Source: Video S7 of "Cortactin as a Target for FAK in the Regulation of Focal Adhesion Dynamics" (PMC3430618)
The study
The authors use mouse embryo fibroblasts lacking focal adhesion kinase (FAK), stably given back GFP-tagged normal or mutant FAK, to study how FAK and the actin-binding protein cortactin act in focal adhesions (sites where the cell attaches to the matrix) and in cell movement.

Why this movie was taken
It is one of a set comparing forms of cortactin. Here cells with normal (WT) GFP-FAK were transfected with RFP-cortactin 3YE, in which three tyrosines that can be phosphorylated are changed to glutamic acid, as a possible mimic of phosphorylation. Green is GFP-FAK, used as a marker of focal adhesions; red is RFP-cortactin 3YE. Transfection was transient, so not every cell need show red. Single merged panel, spinning disc confocal, 60X objective. Cells were plated sparsely on fibronectin-coated glass 48 h after transfection, serum starved, then given growth medium with 50 ng/ml EGF and imaged every 2 min for about 1 h. No clock or scale bar is printed.

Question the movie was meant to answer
In cells expressing this cortactin mutant, where are cortactin and FAK relative to each other, how long do individual GFP-FAK adhesions last, and how do the cells move?

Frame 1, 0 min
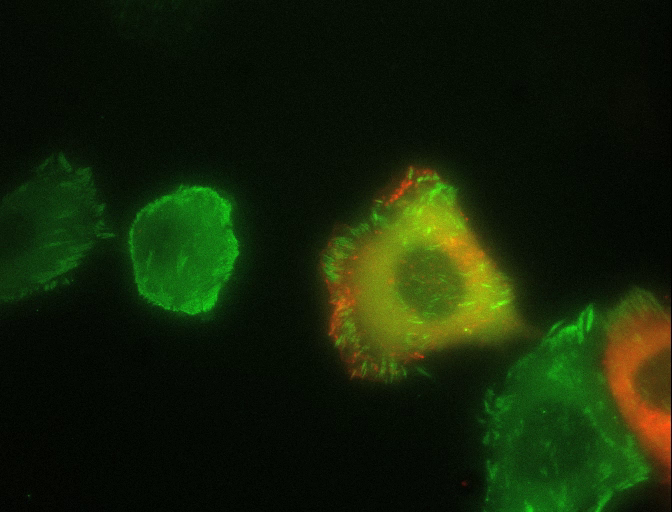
These fibroblasts crawl by coupling two machines. Arp2/3-branched actin, stabilised by cortactin, pushes the edge outward, while integrin adhesions containing FAK grip the fibronectin and must later disassemble so the cell can advance. Growth factors such as EGF stimulate protrusion and Src-family signalling, and the FAK-Src complex is known to phosphorylate cortactin on tyrosines (PMC3245448). The 3YE form carries fixed negative charges at three such sites, so the experiment asks whether permanently "phosphorylated-like" cortactin changes adhesion lifetime and movement. In other cells a related four-site glutamate mutant bound FAK more weakly and sped migration (PMC3245448), though glutamate may mimic phosphotyrosine poorly, since SH2 domains generally do not bind it.

The central cell expresses both proteins and is already spread and polarised. Cortactin 3YE concentrates in patches along its broad, scalloped margin and upper corner, probably where branched actin is assembling. GFP-FAK marks short, radially aligned adhesions among and just behind those patches, so the two are neighbours with only partial overlap. Both also fill the thick cytoplasm around the nucleus, where the blended signal need not mean binding. FAK streaks beneath the nucleus show the cell is anchored centrally too. The opposite, tapering corner may be its rear, but one frame cannot show direction. A second strongly cortactin 3YE-positive cell is cut off by the edge of the field. Nearby cells without detectable RFP, including a rounded one ringed by adhesions, offer an informal comparison.

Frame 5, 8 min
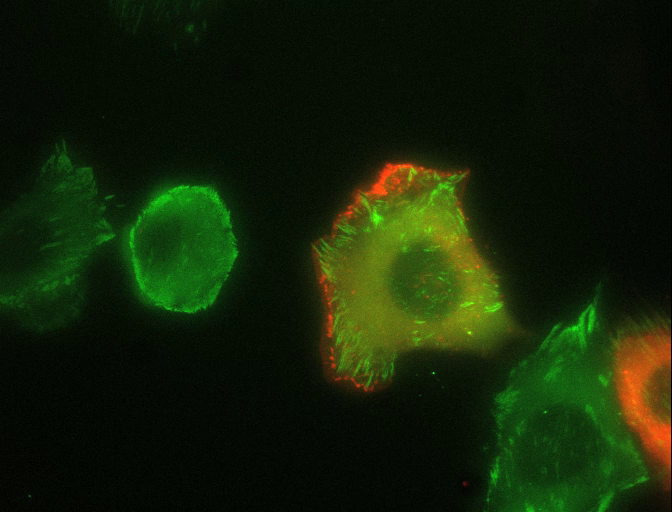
The central cell is converting a ragged margin into a more continuous protruding front. Cortactin 3YE, at first scattered among the adhesions, draws into a narrow rim along the broad edge by 6 min. The upper corner spreads into a cortactin-rich lamellipodium that partly fills the neighbouring notch. This fits branched actin assembling at the membrane, probably under EGF drive, and shows that 3YE can still reach the leading edge.

GFP-FAK adhesions now lie mostly behind that rim as longer radial streaks, so the two proteins separate more clearly than at the start. The lengthening suggests maturation under actomyosin pull. Near the upper notch, one FAK cluster brightens, while several adhesions by the tapering flank persist for all 8 min.

The lower flank loses an outlying adhesion by 2 min and becomes concave, indicating local retraction. The tapering corner barely moves, so a rear role remains plausible. RFP-negative neighbours also remodel their edges, so the activity itself cannot be credited to 3YE.

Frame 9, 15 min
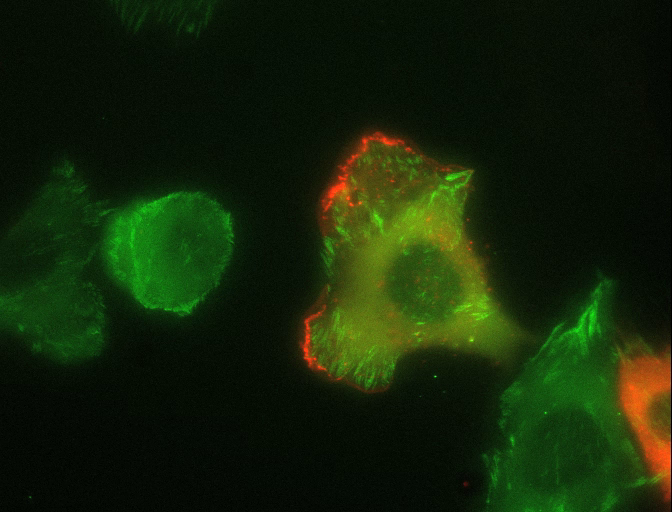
The central cell's front is splitting into two competing lamellipodia, so the continuous front I described at 8 min was transient. Cortactin 3YE thins along the middle of the broad edge from about 12 min as it builds up on the upper and lower lobes. Both lobes advance while the edge between them pulls inward, probably because branched actin assembly persists only at the lobes and contraction wins between them.

In the upper lobe, small GFP-FAK adhesions appear behind the advancing cortactin rim, as expected for nascent adhesions stabilising new membrane. The bright FAK cluster by the old notch stays nearly in place for all 7 min as the edge moves past it, so at least this adhesion is long-lived. Cortactin puncta behind the rim could be actin patches or endosomes.

The RFP-negative rounded cell breaks symmetry, sending a lamella toward its neighbour from about 10 min and leaving a FAK line at its former margin. Such protrusion therefore does not require 3YE.

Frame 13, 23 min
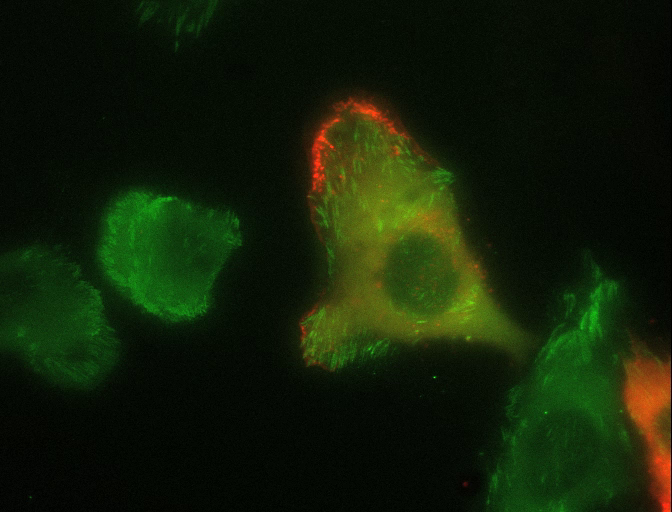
The contest between the two lobes is resolving in favour of the upper one, giving the central cell a single dominant front. Cortactin 3YE stays strong along the upper lobe as it pushes farther outward, shifting between a ragged band and a smooth line, probably as lamellipodial actin ruffles and re-extends. The lower lobe's cortactin rim thins from about 17 min as its lower margin withdraws, suggesting branched actin assembly is failing there.

Behind the upper rim, GFP-FAK adhesions lengthen along the direction of advance, while the bright cluster I called long-lived shrinks nearly in place, so even that adhesion turns over. FAK at the upper side corner shifts inward as the corner blunts, probably by adhesion sliding or remodelling under tension. The opposite corner narrows into a tail, strengthening its rear role, though the nucleus barely moves.

Among RFP-negative neighbours, the formerly rounded cell indents opposite its lamella, and the adjoining cell withdraws an arm, opening a gap.

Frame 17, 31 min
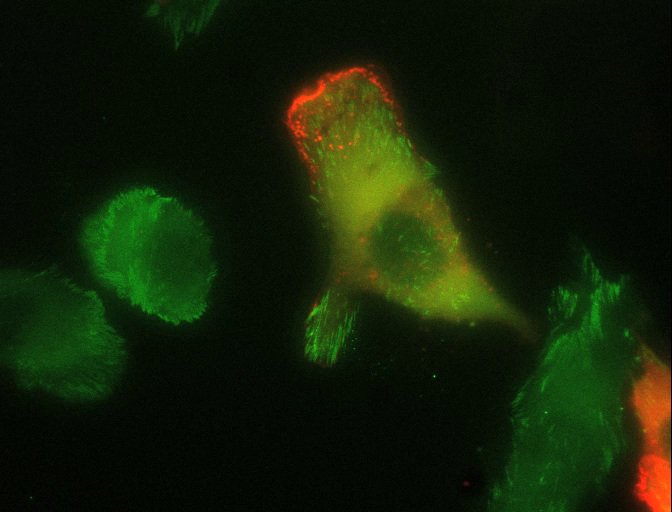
The central cell has moved from extending a front to hauling its body forward. The upper lamellipodium keeps advancing under a strong cortactin 3YE rim, and from about 27 min the nucleus follows it, probably pulled by actomyosin now that one front dominates. By 31 min cortactin thickens on one shoulder of the front and thins on the opposite flank, suggesting actin assembly is biasing the turn. Cortactin puncta gather behind the rim from 29 min; patches left by retracting ruffles or endosomes could explain them.

New GFP-FAK streaks fill in behind the advancing rim while older ones near the nucleus fade, and the side-corner cluster shrinks and shifts inward. The old notch cluster is still faintly detectable at 31 min. The losing lower lobe narrows to a stalk as it gives up its inner adhesions, which leave a few faint FAK dots where they stood, so release there probably strips off some adhesion material. FAK streaks still hold the lobe's tip nearly in place. With the tail also still attached, the cell now drags two trailing anchors, so adhesion lifetime depends strongly on location.

The RFP-negative rounded cell releases its trailing corner by 27 min and shifts toward its lamella, so rear release does not require 3YE.

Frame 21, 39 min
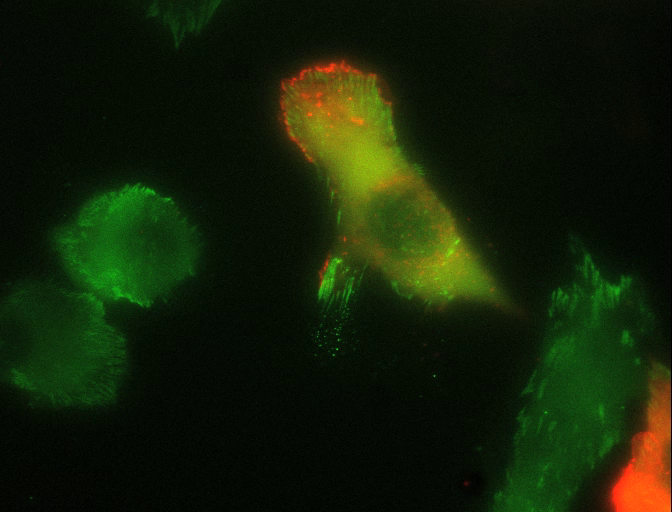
The central cell is now bringing up its rear: the front gains little ground while the nucleus keeps moving forward and the losing lobe lets go. The dot shedding that began on the lobe's inner side now spreads to its tip. From about 35 min the outer FAK streaks break into rows of dots that stay in place as the remaining streaks shorten toward the body. Because FAK is cytoplasmic, the dots are probably adhesion remnants in retraction fibres or torn-off membrane, so contraction may be pulling this anchor off as well as disassembling it. A cortactin 3YE rim forms along the lobe's outer side from 33 min, so some actin assembly persists there.

At the front, the cortactin rim becomes scalloped, then thinner and broken by 39 min, and FAK streaks now reach almost to the edge, which fits a shrinking lamellipodium. Cortactin puncta cluster behind the rim until 37 min, then scatter. FAK brightens beside the rear of the nucleus, probably adhesions under rising load.

The second 3YE-positive cell, at the edge of the field, pushes out a cortactin-rich bulge toward its RFP-negative neighbour, so edge localisation of 3YE is not peculiar to the central cell. The RFP-negative rounded cell withdraws its rear and closes on its neighbour.

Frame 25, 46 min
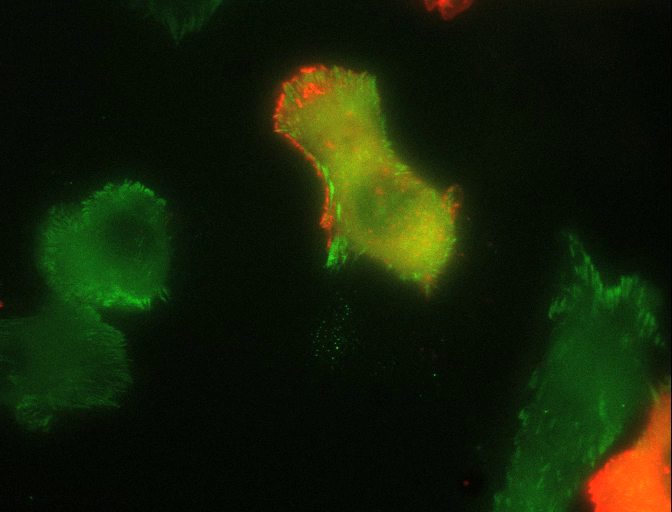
The central cell finally releases its rear. The tail slips only slightly up to 45 min, then collapses toward the nucleus by the next frame, its tip moving about one nuclear diameter within about 2 min. So abrupt a recoil suggests contraction stored as tension and freed when the last attachments failed. FAK adhesions are not resolved at the tail's tip, so their gradual weakening beforehand cannot be excluded. The FAK line beside the rear of the nucleus persists to 45 min and vanishes with the recoil, consistent with a load-bearing adhesion, while cytoplasm bunches into a blunt rear. Small FAK adhesions and a cortactin 3YE-rich ruffle now mark that margin, perhaps because slackened membrane permits new actin assembly.

The losing lobe shortens to a FAK-rich stub, leaving stationary, fading dots behind. Cortactin lines the flank between front and stub from about 43 min, before the recoil, just outside persistent FAK streaks. The front shifts sideways: cortactin concentrates on one shoulder, which creeps outward, while the opposite shoulder loses its rim and withdraws slightly.

A further 3YE-positive cell enters the field behind a cortactin-rich lamellipodium, while the RFP-negative rounded cell spreads a new lamella on its far side.

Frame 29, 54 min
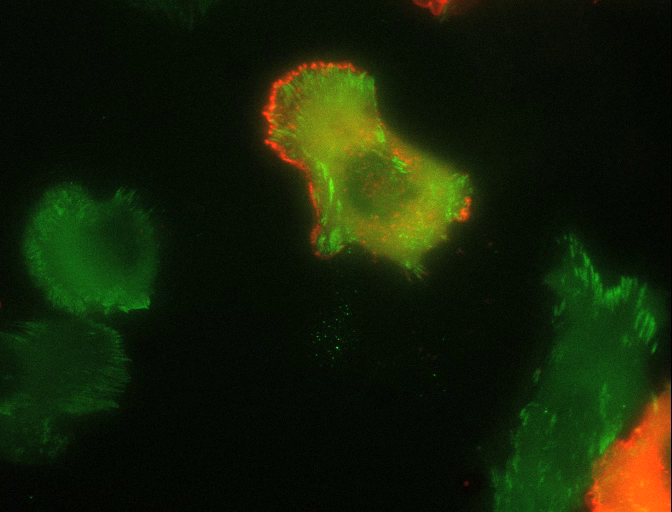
The central cell is respreading after its recoil, with protrusion now at several sites rather than one front. Cortactin 3YE clears from the ruffle-like patch behind the front and by 50 min forms a strong rim from the shoulder down the flank. By 54 min the rim continues across the front as a beaded line, while the shoulder advances only modestly. The nucleus stands out more clearly, probably because the bunched cytoplasm is flattening.

At the rear side corner, the cortactin ruffle extends until about 50 min. FAK streaks then fill in behind it as cortactin shrinks to one patch, suggesting that a ruffle has become an anchored protrusion. The losing lobe's stub stops shortening and gains a small cortactin-lined lamella around its FAK cluster, so retraction there has at least paused.

FAK streaks along the cortactin-lined flank persist throughout, while others beside the nucleus on the opposite flank enlarge, probably under renewed tension. The RFP-negative rounded cell shifts toward its new lamella, withdrawing its opposite side.

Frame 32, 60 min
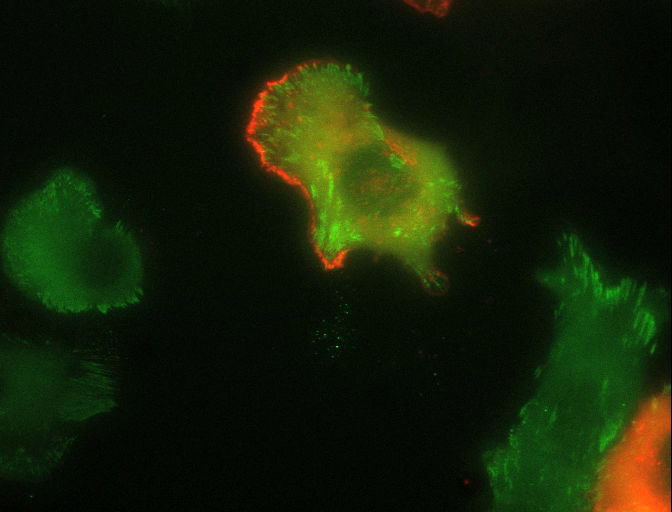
The central cell is turning toward its shoulder while the former losing lobe becomes active again. Cortactin 3YE thickens along the shoulder, which advances throughout, and thins along the old front's top, where GFP-FAK now reaches the edge and the far corner draws in. Branched actin assembly is probably shifting sideways, while the nucleus hardly moves. FAK streaks populate the new shoulder just behind the rim, keeping the two proteins largely separate.

The stub extends a cortactin-capped tip as FAK expands behind it, so its retraction has reversed. A small FAK-containing protrusion with a faint cortactin outline also emerges at the rear. My "anchored protrusion" at the rear side corner was short-lived: its FAK-rich margin withdraws, leaving a thin cortactin-rich process.

FAK streaks on the inner flank persist, whereas the forward cluster on the opposite side fades. The RFP-negative rounded cell moves away from its neighbour. That neighbour's margin retreats and by 60 min leaves thin FAK streaks and rows of dots on the substrate, much like those shed by the central cell's lobe, so this mode of release does not require 3YE. Without a cortactin-WT cell here, 3YE's effect on adhesion lifetime or speed remains unresolved.

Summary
The fibroblast moves by coupling cortactin-rich protrusion, probably branched-actin driven, to FAK-containing adhesions that grip, bear load and let go. In the central cell, cortactin 3YE gathers from scattered marginal patches (0 min) into a leading rim (6–8 min), then splits between two lobes as the edge between them withdraws (12–15 min). The upper lobe wins by about 23 min. New FAK adhesions form behind its rim, and the nucleus follows from about 27 min. The losing lobe shrinks to a stalk by 31 min, shedding FAK dots from its inner side from about 23 min and from its tip from about 35 min. The tail holds until 45 min, then recoils by about one nuclear diameter within about 2 min, probably releasing stored contractile tension. Afterwards the cell respreads at several sites, turns toward its cortactin-rich shoulder and revives the old lobe's stub (50–60 min). Migration is therefore episodic. RFP-negative neighbours also protrude, retract, relocate and shed FAK dots, so none of these behaviours by itself requires 3YE.

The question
Partly answered. Location is clearest: cortactin 3YE lines the protruding edge, with FAK adhesions mostly behind it (15, 31, 60 min), and two partly visible 3YE cells also show cortactin-rich edges. The proteins intermingle at 0 min, and blended signal in thick cytoplasm cannot show binding. Adhesion lifetimes are only bounded, and vary with place: the notch cluster is present at 0 min, shrinks from about 17 min and is still faintly detectable at 31 min, while one flank streak can be followed from about 41 min to the end at 60 min. The FAK line beside the rear of the nucleus lasts roughly 10 min, ending with the recoil. Two-minute sampling and crowding prevent a reliable population lifetime. Movement is clear for one cell: lobe competition, advance, recoil and turning, with the nucleus shifting roughly one and a half diameters. The mutant's effect is unanswered. In the companion cortactin-WT movie, the main cell likewise has both proteins, withdraws one margin and leaves FAK streaks behind, but one cell per condition cannot measure a difference in lifetime or speed.

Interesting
1. FAK dots remain where the lobe withdrew and stay fixed, without visible cell body, to 60 min; most of those present at 43 min can still be found then, though dimmer. They could be torn membrane, thin retraction fibres or migrasomes, vesicles on retraction fibres that are held to fibronectin by integrin α5β1 in other cells (PMC5674152). Any of these would make release partly mechanical. An RFP-negative neighbour and a cortactin-WT cell leave similar remnants, so shedding is not special to 3YE. I am confident they persist, but unsure what they are. Membrane, tetraspanin and integrin labels, with contractility inhibition, would test this.

2. After the tail recoils, cortactin ruffles appear at the new rear and protrusion spreads to several sites. Falling membrane tension may free actin assembly from one dominant front. The rear ruffle appears with the recoil, but the flank's cortactin rim began by about 43 min, before it, so recoil cannot explain all the new sites. The cause is speculative, from one event. Laser-cutting tails while measuring tension, with uncut controls, would test it.

3. The stub resumes protruding around its retained FAK cluster (54–60 min), and cortactin lines the flank beside persistent FAK streaks. Surviving adhesions may seed protrusion, perhaps through Rac; equally, protrusion may preserve the adhesions. My confidence is low to moderate. A Rac biosensor and local optogenetic Rac control, plus local FAK or Src inhibition, could separate these.

